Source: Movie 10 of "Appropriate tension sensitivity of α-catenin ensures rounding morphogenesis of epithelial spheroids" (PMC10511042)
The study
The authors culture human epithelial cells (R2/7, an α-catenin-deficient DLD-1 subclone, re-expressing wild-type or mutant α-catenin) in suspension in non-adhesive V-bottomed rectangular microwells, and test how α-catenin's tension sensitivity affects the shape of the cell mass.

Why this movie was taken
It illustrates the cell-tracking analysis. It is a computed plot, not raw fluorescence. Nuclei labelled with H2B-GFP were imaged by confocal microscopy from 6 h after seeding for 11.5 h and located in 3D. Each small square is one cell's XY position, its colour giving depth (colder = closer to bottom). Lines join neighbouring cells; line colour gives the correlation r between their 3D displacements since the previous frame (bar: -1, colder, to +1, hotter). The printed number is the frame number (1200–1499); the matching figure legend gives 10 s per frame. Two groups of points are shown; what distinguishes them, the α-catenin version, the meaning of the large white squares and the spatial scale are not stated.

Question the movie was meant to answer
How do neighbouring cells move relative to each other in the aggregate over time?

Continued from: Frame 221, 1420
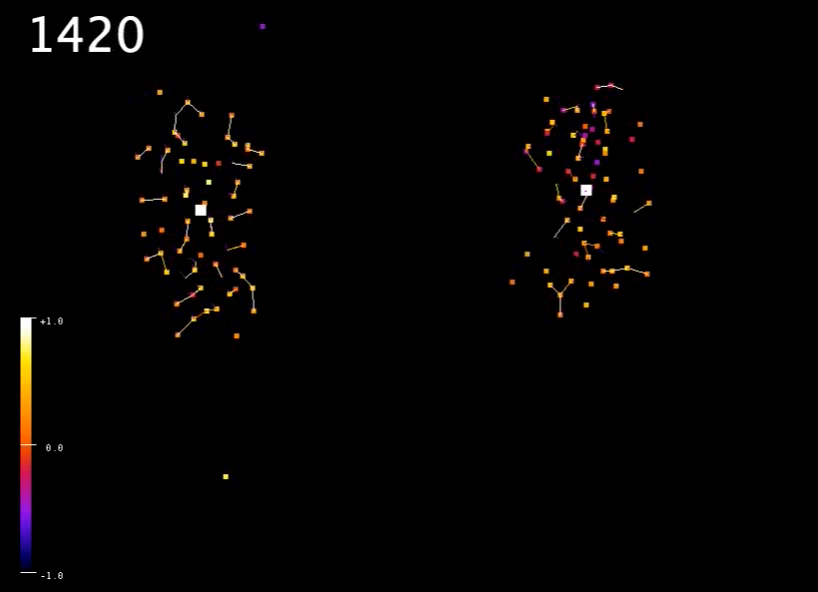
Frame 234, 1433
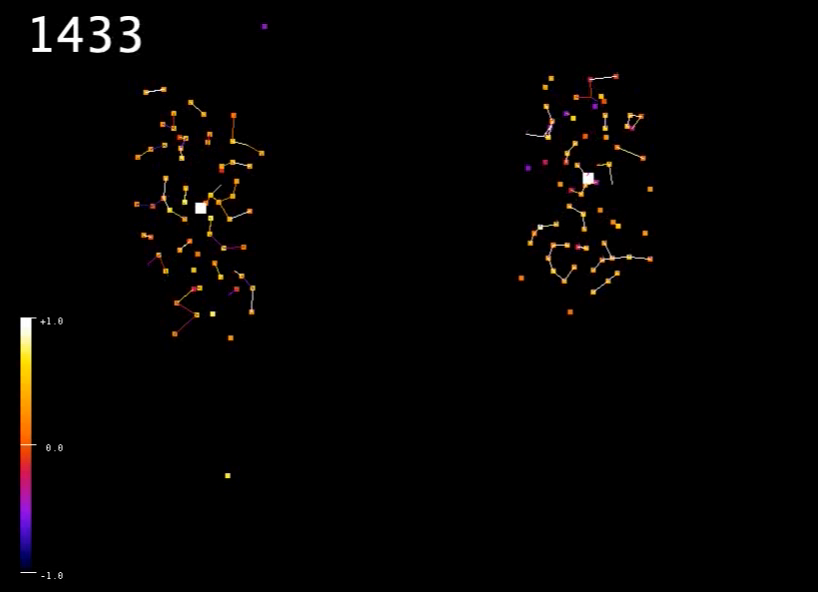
The tapered group slides toward its wide end again, continuing the reversal seen at 1420. Wide-end nuclei advance about 4–5% of its length, mostly by 1426, and those on the far flank and just behind the tip about 6%. Isolated cells hardly move along this axis, arguing against drift. The outermost tip nucleus shifts sideways by 1422, then lags as its nearest neighbour's gap widens by about half, so that contact probably stretches or slips.

On the near flank, two nuclei overlapping in plan part. The shallower travels with the mass, while the deeper one edges outward, then after 1426 moves tipward by about 7% of the group's length. Their links were mostly positive until 1426, then disappear. The deeper cell converges on an inner neighbour, fitting their negative r at 1429. Junctional exchange, crawling or rolling could explain this.

The former turning pair no longer slides tipward; its outer cell draws inward. The band pivots slightly, its far-end pair still together.

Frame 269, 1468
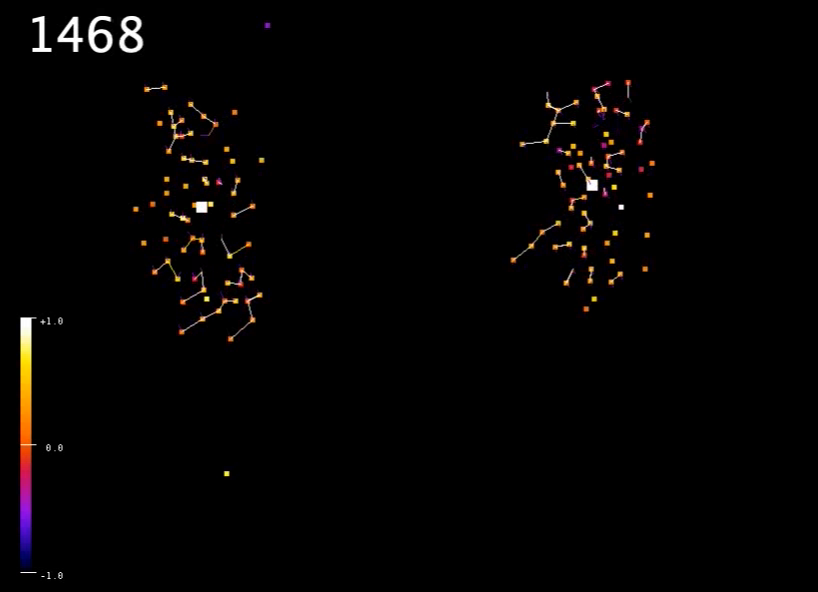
The tapered group's narrow tip now swings away from the band. Its outermost nucleus moves about 7% of the group's length, mostly after 1450, while its gap to the nearest inner nucleus falls by roughly half. Outer nuclei at the wide end also shift away by about 5% and slightly tipward, shortening the mass by around 4%. Isolated cells move only about 1%, so drift cannot explain this. Actomyosin pulling through cadherin junctions could, but rolling in the well remains possible.

On the near flank, the former turning pair closes its gap by about 40%, mostly by 1450, as the outer nucleus moves toward the wide end and slightly outward. Their r, opposed at 1439, is near +1 once spacing stabilises. By 1468 they form a linked row with two inner cells. This supports a retained contact that stretches and recovers.

The deep flank nucleus is no longer plotted at its outer position from 1439, so its fate is unclear. The band roughly holds its length; its end opposite the far-end pair, where the stray cell rejoined, edges 2–3% toward the tapered group.

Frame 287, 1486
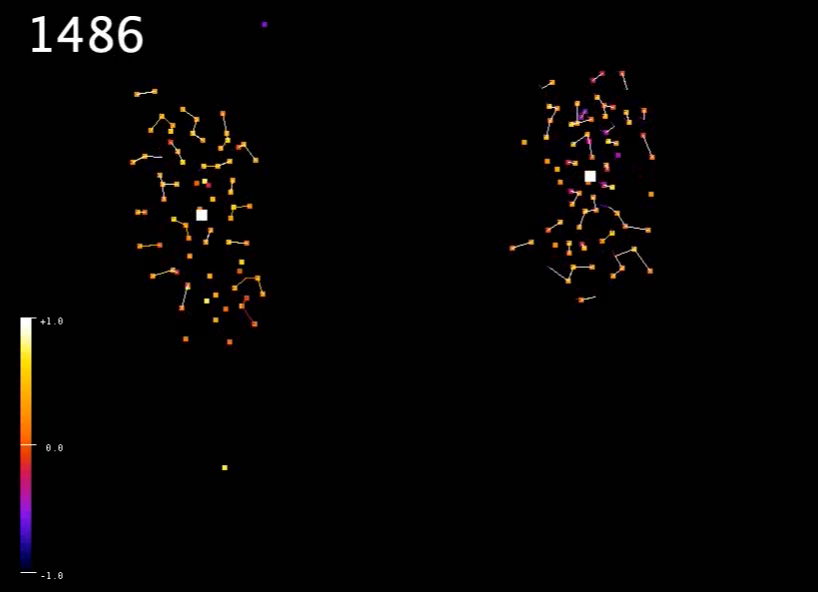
Both cell masses move with little change in length, and they move in opposite directions, which argues against simple sample drift. The tapered group slides gradually toward its wide end, with nuclei at the tip and wide end both shifting about 4% of its length, so 1468's slight shortening persists. Both ends also edge toward the band, partly undoing the tip's swing, but the deep isolated cell shares some of this sideways motion. The band meanwhile shifts about 2% away from the end with the far-end pair. It also pivots: that pair moves about 4% sideways, away from the tapered group, as nuclei in the opposite half shift about 2% toward it. Cadherin junctions could carry each mass as one body, although passive rocking or sliding in the well still fits.

On the tapered group's near flank, the former turning pair swings to point more directly outward, mostly after 1480, with little change in spacing. The pair stays linked near +1 at 1486, suggesting retained contact. Its direct link to the two inner cells is absent, but that gap grows only slightly, so separation is unproven.

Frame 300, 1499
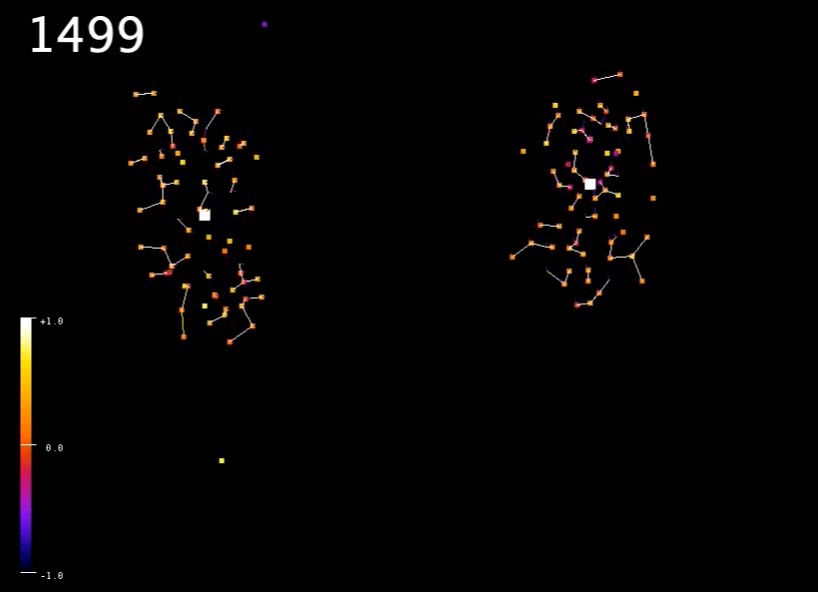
The tapered group now slides back toward its narrow tip, so 1486's slide was temporary. Near-flank, far-flank and tip nuclei move about 2–4% of its length, with a surge by 1490 that partly recoils. The deepest wide-end nuclei hardly shift, so the mass stretches slightly, offsetting part of 1468's shortening. Actomyosin relaxation or a yielding contact could allow this, as could tilting. The deep isolated cell is still and the shallow one moves the opposite way, arguing against drift.

On the near flank, the former turning pair's outer nucleus swings tipward, mostly after 1497. Behind it, two inner nuclei separate by about half, yet one keeps its distance from the pair: cells still shift around each other within a connected mass.

The shallow isolated cell moves steadily toward the band, probably crawling or settling. The band barely moves; its end nuclei regain links near +1 without approaching neighbours.

Over these 50 minutes both masses stay cohesive while rocking and rearranging locally. The tapered mass matches the study's wild-type recording; r alone cannot say which α-catenin the band carries.

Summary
Held by cadherin junctions in non-adhesive wells, these cells form two connected masses that deform slowly while individual nuclei move locally. From other work, α-catenin links the junctions to actin and responds to tension (PMC4843013), so contraction could be shared between cells. No junctions or forces are visible here. The study's raw H2B-GFP movie shows the tapered group's nuclei in the same arrangement, labelled wild type, from 9 h 20 min after seeding; the band's α-catenin is not stated.

Over about 50 minutes, both masses slide, pivot and rock without breaking up, mostly by about a nucleus width or less. A stray cell rejoins the band at 1236–1248. The tapered group spreads at its wide end by 1268, swings by 1292 and slides toward its wide end at 1294–1304; its corner cell leaves the flank and probably returns by 1358–1372. A near-flank pair turns, separates and closes repeatedly at 1307–1486.

Small steps add up. The band is about 10% shorter by 1386, then partly relengthens to end about 5–7% shorter and roughly 10% wider. The tapered group's outermost nuclei end nearly as far apart as at first, but its nuclei gather closer, their spread falling about 7% along the axis and 11% across it, mostly by 1350. Contraction, rolling, settling and changing detection all remain possible.

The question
The movie answers the question partly. Linked neighbours often step almost in parallel (near +1), as in much of 1358 and 1499, but parallel and opposed links coexist and change within frames (1200, 1224, 1248). Strongly opposed links are drawn almost black on black, so the plot makes neighbours look more coordinated than they are. Cells therefore share motion intermittently while still turning and slipping past neighbours (1307–1338, 1405–1420). High r does not mean fixed spacing: the corner cell moved in parallel while separating at 1258–1265. Low r does not mean detachment: converging or turning cells can oppose each other. Without knowing the band's α-catenin, the movie cannot show how tension sensitivity alters coordination.

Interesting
1. The two masses compact differently: the band becomes less elongated with little change in overall nuclear spread, while the wild-type tapered mass shrinks in spread by about a sixth. This could reflect contraction or just tilt. Confidence is moderate in the plotted change, low in its cause. Measure 3D shape across many aggregates, with and without blebbistatin.

2. Near-flank neighbours exchange places, separate and close repeatedly (1306–1338, 1348–1372, 1397–1486). In the raw movie this pair and many other edge nuclei have condensed chromatin, as in mitosis, so rounding may let them roll on the surface. Some epithelial cells lower E-cadherin as they round up, but others keep it (PMC7132200), so weak adhesion is a guess. Confidence is high in the turning, low in the mechanism. Image membranes, E-cadherin and vinculin with a mitotic marker, and compare interphase with mitotic neighbours.

3. Deep nuclei in the tapered group's wide half lie along the flank facing the band at 1248, but many plotted at 1420 and 1499 lie more centrally. The group may be rolling, or cells may be settling toward the V-shaped bottom. Confidence is low because nuclei disappear and identities are uncertain. Sparse nuclear labelling, continuous 3D tracks and beads fixed to the well could separate rotation, individual migration and drift.

